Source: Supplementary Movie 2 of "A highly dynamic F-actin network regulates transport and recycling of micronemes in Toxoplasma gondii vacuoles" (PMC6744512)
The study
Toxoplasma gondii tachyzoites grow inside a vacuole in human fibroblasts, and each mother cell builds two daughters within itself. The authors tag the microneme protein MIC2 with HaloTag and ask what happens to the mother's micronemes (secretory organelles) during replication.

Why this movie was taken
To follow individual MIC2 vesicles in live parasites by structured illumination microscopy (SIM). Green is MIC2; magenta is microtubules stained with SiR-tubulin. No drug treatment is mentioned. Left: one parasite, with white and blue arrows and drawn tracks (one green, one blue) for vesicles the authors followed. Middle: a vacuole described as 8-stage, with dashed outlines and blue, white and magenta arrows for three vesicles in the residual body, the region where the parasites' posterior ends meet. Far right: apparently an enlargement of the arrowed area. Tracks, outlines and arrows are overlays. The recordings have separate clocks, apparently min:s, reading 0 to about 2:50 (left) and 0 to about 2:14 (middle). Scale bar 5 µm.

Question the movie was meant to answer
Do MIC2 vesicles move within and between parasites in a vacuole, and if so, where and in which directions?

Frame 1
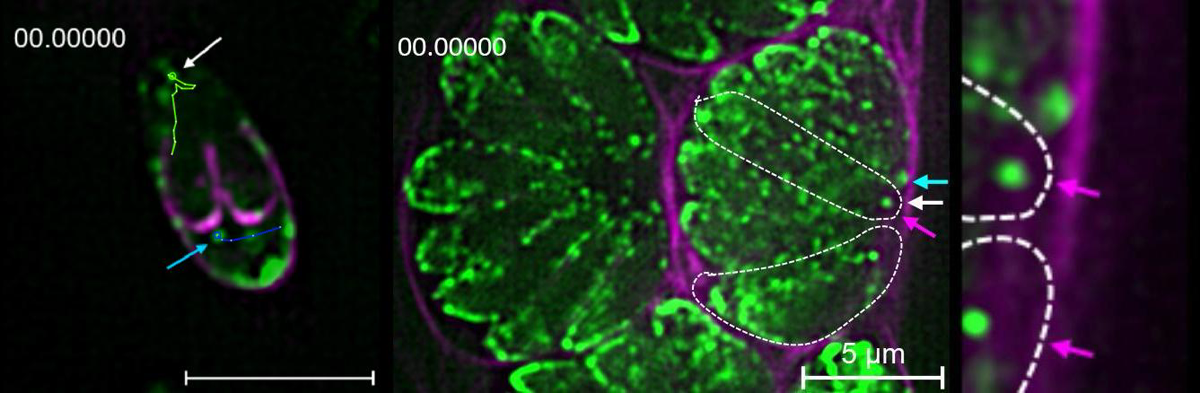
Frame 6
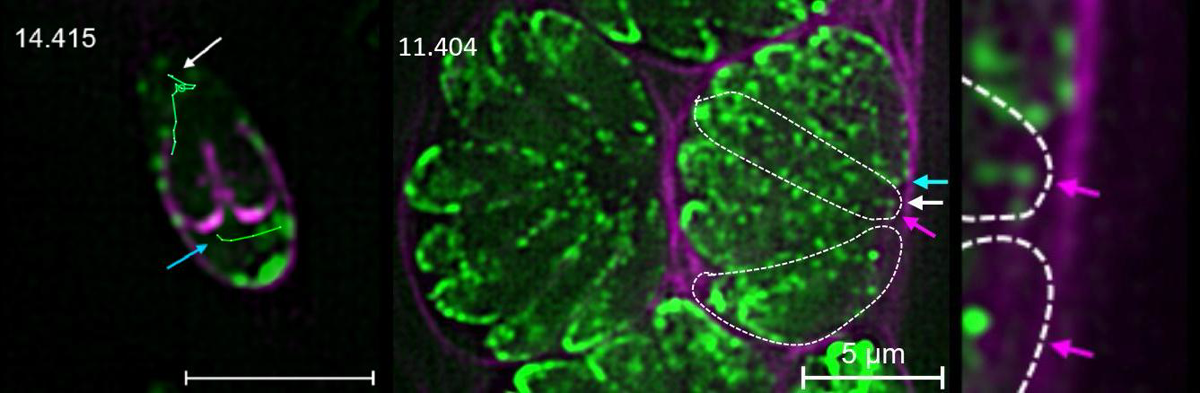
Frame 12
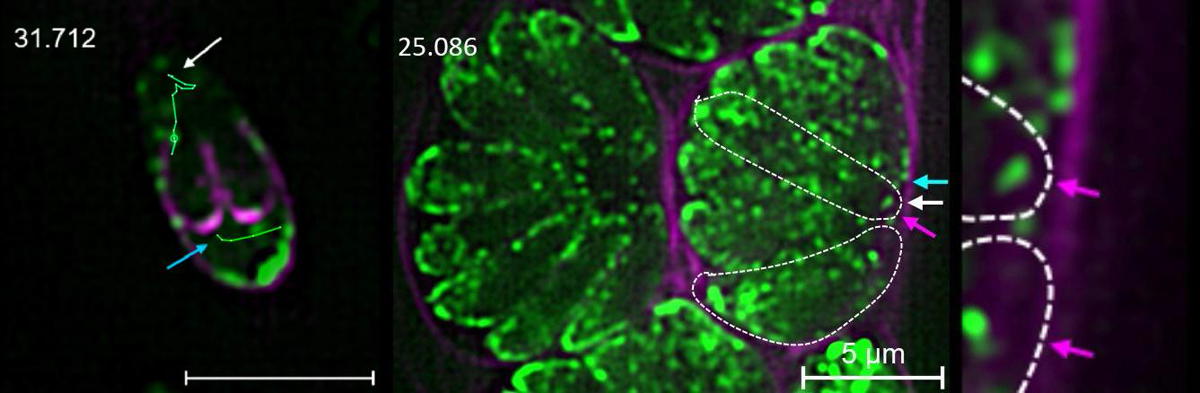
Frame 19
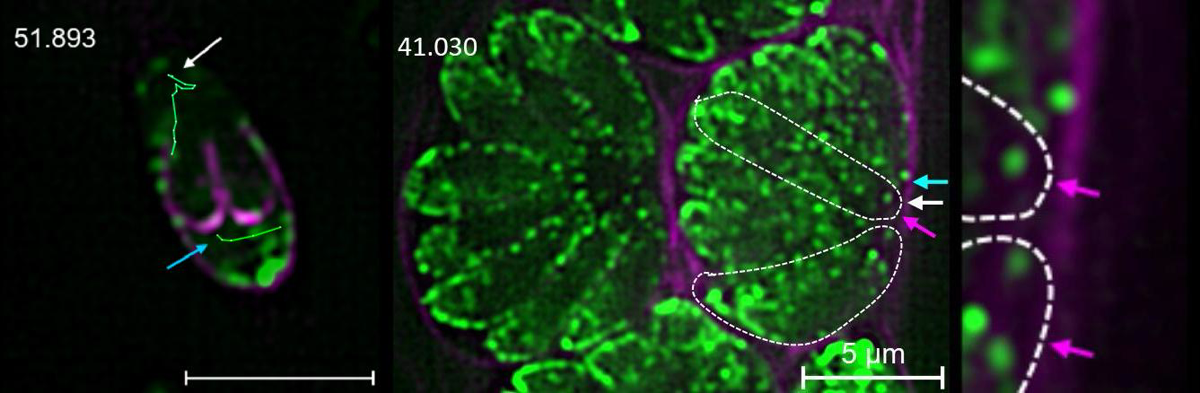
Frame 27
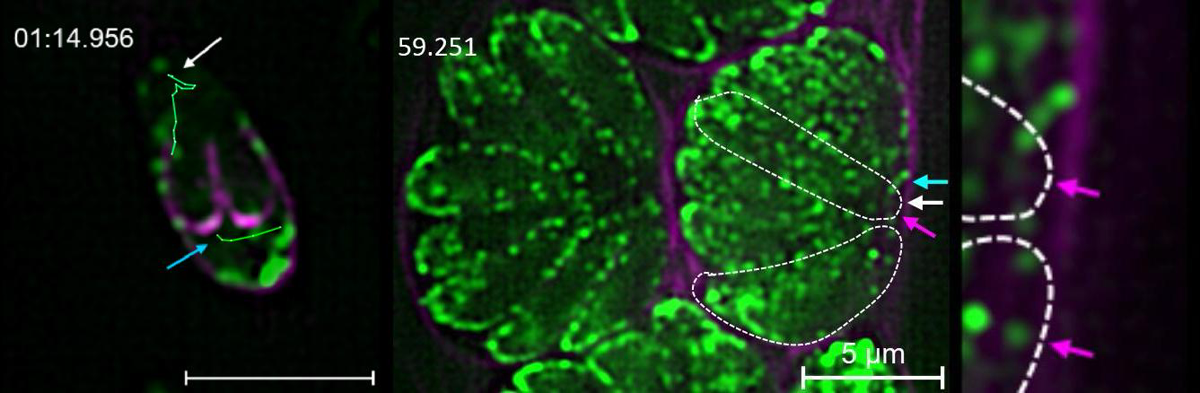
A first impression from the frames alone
Only part of a MIC2 cluster is exported while the rest is kept. Seen: the vesicle in the upper tip breaks into three spots by frame 6; two rejoin and stay, while the smallest waits at the border, crosses and remains in the sister. Inference: the unit of exchange may be a subset sorted from a cluster, so sharing between sisters could be graded rather than all-or-none. A cluster coming apart is more likely than membrane fission, but SIM cannot decide.

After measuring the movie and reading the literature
A vesicle spot separates and part crosses first
In one recorded case, a bright spot of secretory vesicles at the tip of one parasite comes apart and about half crosses to the neighbour, but the other half does not stay put and, by the authors' own tracking, later moves the same way, so lasting retention is not supported.

First, the limits: this is one cluster in one recording, and the decisive tests (3D tracking or photoconversion) cannot be run on a single-plane overlay movie. Summed brightness is not conserved across the split, and my tracking loses the remaining part at frame 24.

The event itself is visible. Toxoplasma sisters in a vacuole stay connected at their posterior ends, and MIC2-carrying vesicles move between them. In the marked upper tip a spot of 223 x 251 nm stretches by frame 3 and becomes three peaks in frames 4-6. Two come together again. The third pauses at the drawn border in frames 6-11, passes the gap in frames 12-15 and is inside the sister's outline from frame 16-17, about 1.1 µm from the start. The unmagnified panel agrees, and drift is negligible.

Two parts of the claim fail. The exported piece is not reliably smallest: it rises from 11k at the border to 53k in the gap, and at frame 17 both parts measure 33k. Panel-wide green varies only 3.5%, so these swings reflect movement through focus or vesicles joining. Nor does the rest stay: it leaves the tip upward in frames 20-23. Later, a spot pair in the same tip leaves: in frames 54-57 the upper tip falls from 63k to 0.3k while the gap peaks at 59k, and the lower tip reaches 52k by frame 59. That this pair includes the remainder is the authors' tracking, not mine. The outlines are hand-drawn, so 'crossing' also rests on their placement.

The simplest account is several vesicles within one resolution-limited spot moving off one after another. That is inference: a visible tail in frames 4-5 argues against an unrelated vesicle coming into focus, but 66 of 493 spots here lack a predecessor. Membrane division is untested, as is the motive force.

The source paper already has this. Supplementary Fig. 3, from this recording, labels the first spot '2/3', says particle 3 dissociates and moves anterograde, and shows particle 2 meeting particle 1 and moving the same way later. In Movie 6 a posterior blob likewise departs in two steps, plotted in Fig. 3f,g; of five movies opened this is the only related case. The text and summary figure call the residual body a sorting station, and an earlier study reports exchange of vesicles and protein between sisters. What is left is the short three-peak stage and the near-equal shares.

Graded export by selecting a subset is therefore not supported. Staggered movement of separate vesicles fits better and is already plotted.

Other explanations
1. The small spot is an unrelated vesicle rising into focus. For: single plane; about five-fold brightness change while crossing; summed signal not conserved; automatic links miss at frames 4, 7 and 10, and 13% of spots (66 of 493) lack a predecessor within 22 px. Against: in frames 4-5 a curved tail joined to the cluster extends stepwise to the border. About 15%.
2. True fission of one MIC2 compartment. For: elongation and bridge. Against: the 223 x 251 nm starting spot is only slightly larger than single spots here (about 150-230 nm), so two organelles fit in it; SIM cannot decide. About 6%.
3. Selective sorting, with the rest retained. For: the two parts diverge for about 90 s and I cannot prove that the remainder is what crosses later. Against: it leaves the tip at frames 20-23 anyway; the authors' track has it cross later; shares are about half each; n = 1. About 4%.
4. A further piece joined the exported spot at frames 13-14 (upper ROI 59k to 36k, gap 13k to 45k). Compatible with the best explanation; a focus change also fits.

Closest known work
PMC6744512 (source; passages, Figs 1, 3, 8, Supplementary Figs 3 and 4 opened) is the nearest: same vesicles, same dissociation and transfer plotted. Left over: only the brief three-peak stage and the roughly equal shares.
PMC5375643 (passages opened): vesicles and cytosolic protein pass between parasites of one vacuole; cytosolic exchange is lost without actin; different vesicle marker (GAPM1a), no cluster splitting in passages read.
PMC7880465 (passages opened): live fission and fusion of rhoptry (Rop1) compartments in one parasite; different organelle, no transfer between sisters.
PMC6372287 and PMC5477499 (not opened; abstract openings in search only): formin 3 or myosins in cell-cell communication; no individual microneme clusters in the openings seen.

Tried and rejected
Drift or repeated frames as cause: drift 0.3 px or less, 60 distinct frames. Global bleaching or exposure flicker: panel green varies 3.5% peak to peak; display rescaling by the authors cannot be excluded. Enlargement artefact: same sequence in the unmagnified panel. Intensity conservation as proof of one parent: failed. Continuous automatic tracking of the remainder to its later crossing: failed, broken at frames 21 and 24. A first lower-tip total for frames 37-60 used a wider ROI that included another spot; replaced by the matched ROI. A return from the sister at frames 24-30 (y 223 to 196) has no clear predecessor, so not claimed; it may be part of what crosses later.

